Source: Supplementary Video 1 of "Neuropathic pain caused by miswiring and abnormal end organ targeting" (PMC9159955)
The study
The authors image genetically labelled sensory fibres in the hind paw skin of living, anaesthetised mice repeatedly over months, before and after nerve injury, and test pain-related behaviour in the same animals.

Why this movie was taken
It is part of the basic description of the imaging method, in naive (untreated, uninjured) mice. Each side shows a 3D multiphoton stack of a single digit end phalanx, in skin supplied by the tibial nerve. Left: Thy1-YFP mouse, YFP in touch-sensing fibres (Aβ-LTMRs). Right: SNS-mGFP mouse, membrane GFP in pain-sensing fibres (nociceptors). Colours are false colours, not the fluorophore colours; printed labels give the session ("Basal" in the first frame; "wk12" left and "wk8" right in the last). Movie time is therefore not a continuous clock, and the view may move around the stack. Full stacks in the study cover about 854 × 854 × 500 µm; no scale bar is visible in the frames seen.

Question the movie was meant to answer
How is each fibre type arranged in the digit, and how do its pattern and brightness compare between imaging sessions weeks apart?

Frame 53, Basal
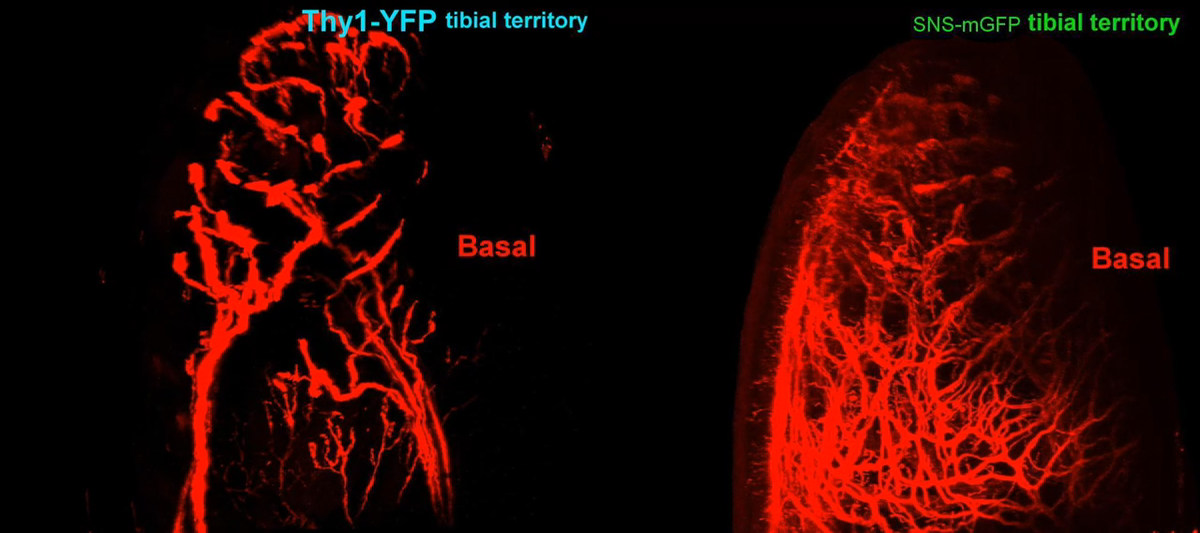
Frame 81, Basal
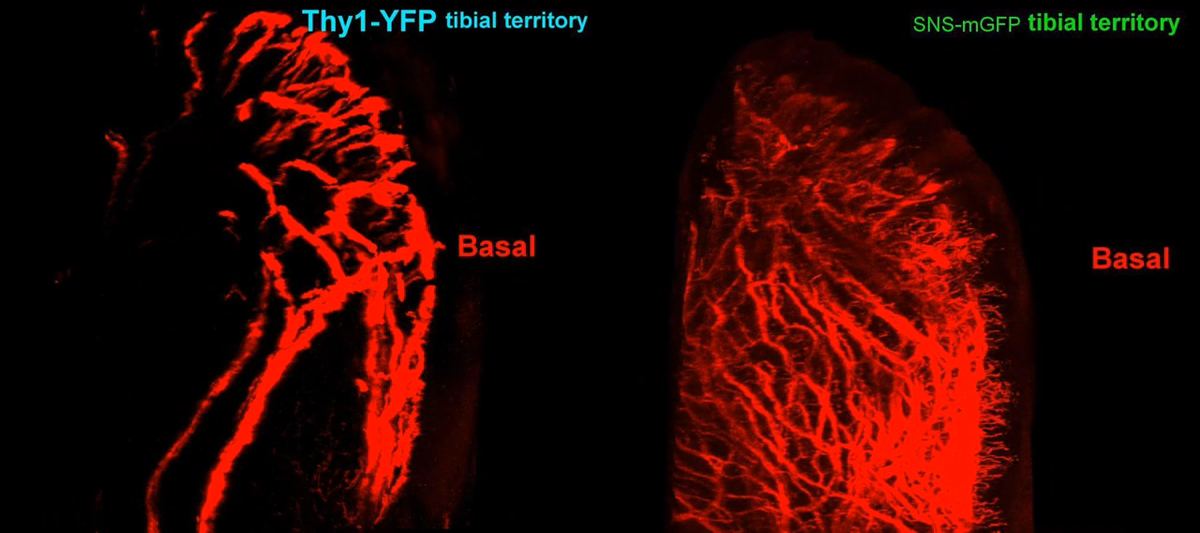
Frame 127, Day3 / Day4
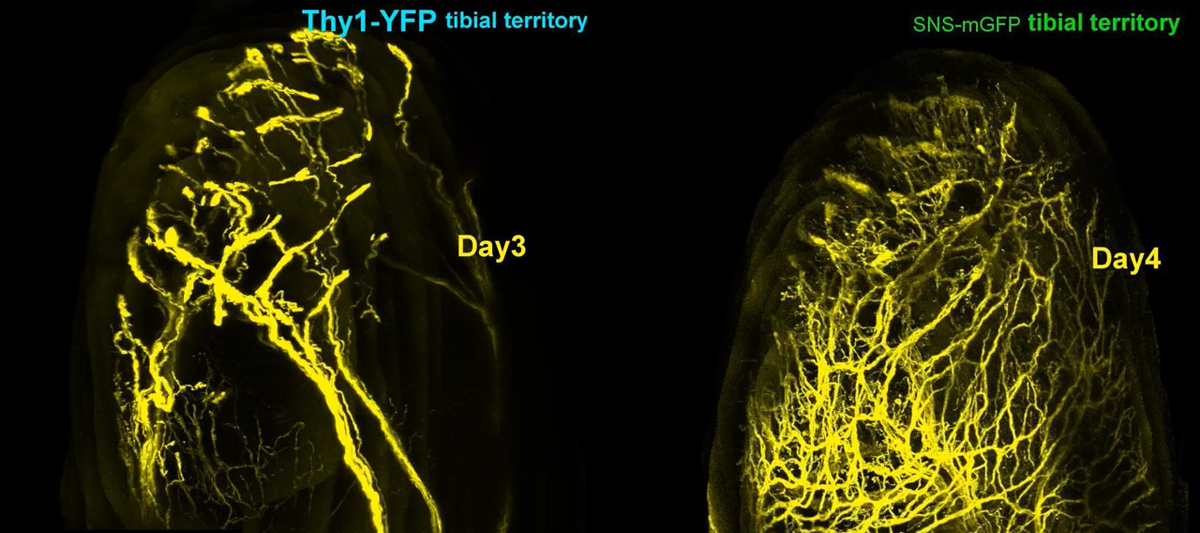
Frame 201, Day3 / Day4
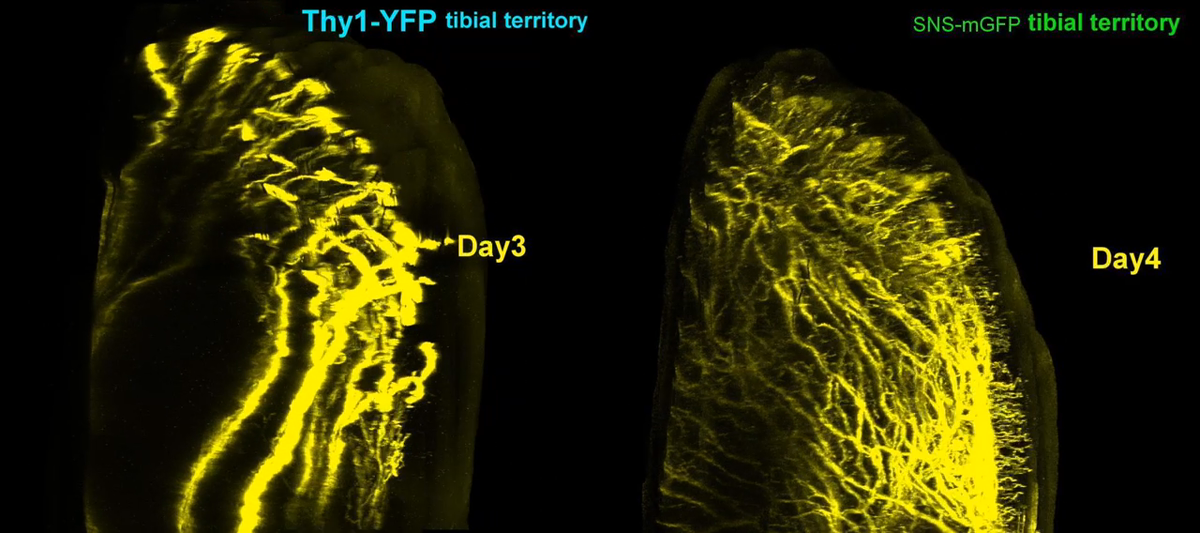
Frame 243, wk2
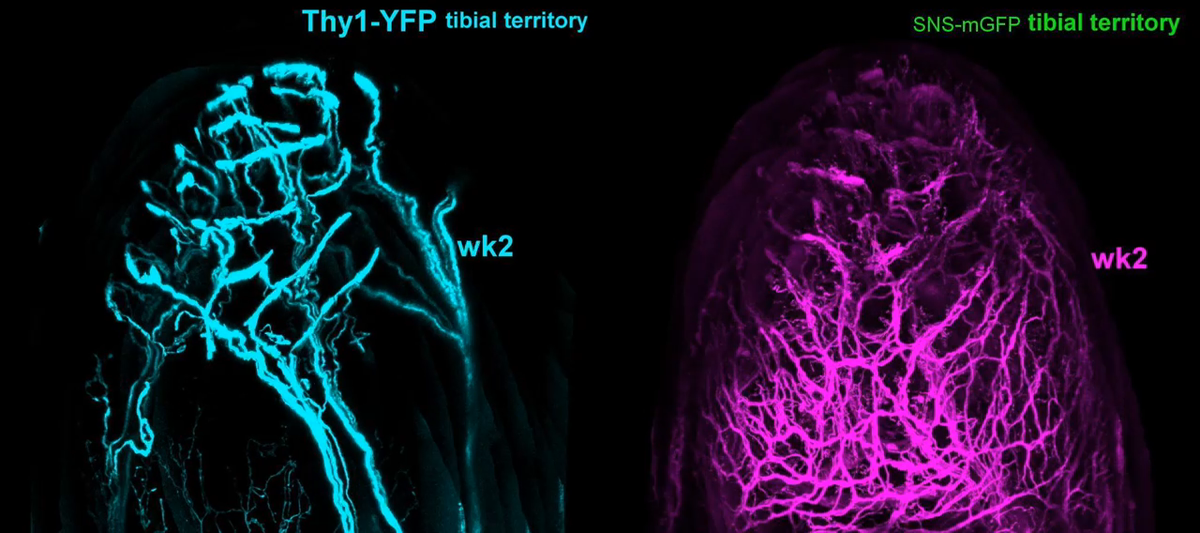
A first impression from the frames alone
A beaded side piece on the hooked Aβ-LTMR branch is visible at Basal and Day 3 but not from wk2 on, while its parent persists. Seen: at Basal (frames 1, 53, 120) and Day 3 (127, 171, 240) a short beaded piece runs from the elbow of the hook toward the midline and ends in small blobs. At wk2 (291, 297, 359), wk4 (419, 479) and wk12 (539, 599) the hook keeps its bend and blunt end, but I cannot find this piece. The hook also stays bright, so the loss does not look like general dimming there. Inference: one collateral may have been pruned between Day 3 and wk2 on a stable parent, in the same interval in which a nearby U became a loop. Against it: the piece may have dropped below the display level or turned into the line of sight, and it could be a fine arbor that only overlaps the hook.

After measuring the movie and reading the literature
Touch-fibre side branch vanishes while its parent stays
In one mouse toe with no nerve injury, imaged repeatedly, one short beaded side branch of a touch fibre is seen at baseline, day 3 and week 1 but can no longer be found from week 2 on, although its parent fibre and fainter neighbouring twigs remain visible.

What could not be tested comes first: no raw stacks, no same-day repeat scans, no second axon marker, and no second uninjured digit followed over weeks. The claim therefore covers 1 branch in 1 digit of 1 mouse.

The hook is a bright branch of the looser touch-fibre bundle. At Basal and Day 3 a thin beaded process leaves its elbow, runs toward the midline and ends in bright swellings. As the Day 3 stack turns, its root stays on the elbow, which supports a true branch. At wk2, wk4 and wk12 the hook keeps its shape, but the process and swellings are not found, including in eight sampled views each at wk2 and wk12.

After landmark registration, signal along the Day 3 path goes 244, 193, 12, 11, 7. Two fine neighbours, dimmer than the piece at Day 3, go 170, 69, 37, 26, 31 and 100, 78, 51, 47, 48, and stay visible. Overall dimming alone does not explain this. Against it: the neighbours dim too, the wk2 fit is loose (5.2 px), background is clipped to zero at wk4 and wk12, and a faint crossbar lies near the old path. A remnant below the display floor remains possible.

Video 2's sham basal stack is the same stack (correlation 0.82; other digits 0.22-0.26), and Fig. 1c's sham mouse 359 matches by eye. Template matching does not establish identity between sessions (0.30-0.38, near the 0.32 reached by other digits), so that rests on labels and visible landmarks. In Fig. 1c the process is present at Basal and 1 w and not seen at 8, 16 and 42 w; background and fine fibres are visible at 8 and 16 w. This places the change between weeks 1 and 2 and argues against background removal. It also suggests that the 'naive' animal is a sham-operated one.

The paper uses sham mice as evidence of stable innervation, which trunks and total length can still satisfy; the text I read does not mention this branch. The nearest paper opened describes pruning of epidermal nociceptor-type endings, not dermal nerves (PMC6565750). Some figures, including Extended Data Fig. 7 and Fig. 3, were not opened.

Conclusion: the disappearance is confirmed. Physical loss is the best explanation (about 0.65). Pruning as a regulated process is untested. Tracing raw stacks of weeks 1 and 2 and counting gained and lost collaterals in all sham Thy1-YFP mice would decide it.

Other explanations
1. Dimmed, thinned or sank below the display floor (about 0.20). For: fine fibres are dimmer on the display in later sessions, background is clipped to 0 at wk4/wk12, faint crossbar near the path. Against: dimmer neighbours stay visible; still missing in Fig. 1c at 8 and 16 w.
2. Removed by the user-labelled autofluorescence segmentation (about 0.07). For: Methods and Supplementary Note 2 describe it. Against: missing in Fig. 1c panels with background visible.
3. Turned into the line of sight (about 0.03). Against: not found in 8 sampled views each at wk2 and wk12; neighbours register.
4. Retracted or folded onto the hook (about 0.05). The elbow spur that remains was already there at Basal and Day 3. This would be remodelling rather than shedding.
5. Not a branch of the hook but an overlapping fine fibre (about 0.15, concerns attachment only). Against: root tracks the elbow at Day 3; not tested in raw 3D.
6. Surgery, photodamage or handling as cause of a real loss: cannot be separated. The digit matches 'sham mouse 359' in Fig. 1c, so 'naive' may not be exact.

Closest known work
Nearest opened: PMC6565750 (passages): in normal mouse skin, epidermal Nav1.8+ endings extend, retract and are locally pruned over 53 ± 32 µm, seen in epidermal but not dermal nerves. Same: a short terminal stretch lost without injury. Different: nociceptor-type epidermal endings, time-lapse, ear.
PMC9159955 (source, opened): the same digit shown, described as stable.
Not opened, title and abstract opening only: PMC6028454 (oral innervation in adult and aging mice), PMC4351979 (which large sensory neurons Thy1-YFP-16 labels).
Left as new: one touch-fibre collateral lost over about a week in one uninjured digit. PMC searches by title and abstract found no paper following single Aβ digit collaterals; that is a limited search.

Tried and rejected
Searched for the piece at gamma 0.4-0.5 in all sessions and in rotation views: not found from wk2. The faint wk4/wk12 crossbar joins twigs of the fine arbor at arbor brightness and lies slightly below the old path, but a dim remnant is not excluded. Whole-pattern template matching failed as a test of identity across sessions: this movie's Day 3, wk4 and wk12 frames match Video 2's basal at only 0.38, 0.30 and 0.33, and its wk42 at 0.34, against up to 0.32 for other digits. Identity across sessions therefore rests on the movie's labels and on landmarks picked by eye. Video 2 wk42 was set aside because its fine arbor is missing too. The first reader's link to a U becoming a loop was not measured; a loop is already visible by eye at 1 w in Fig. 1c.

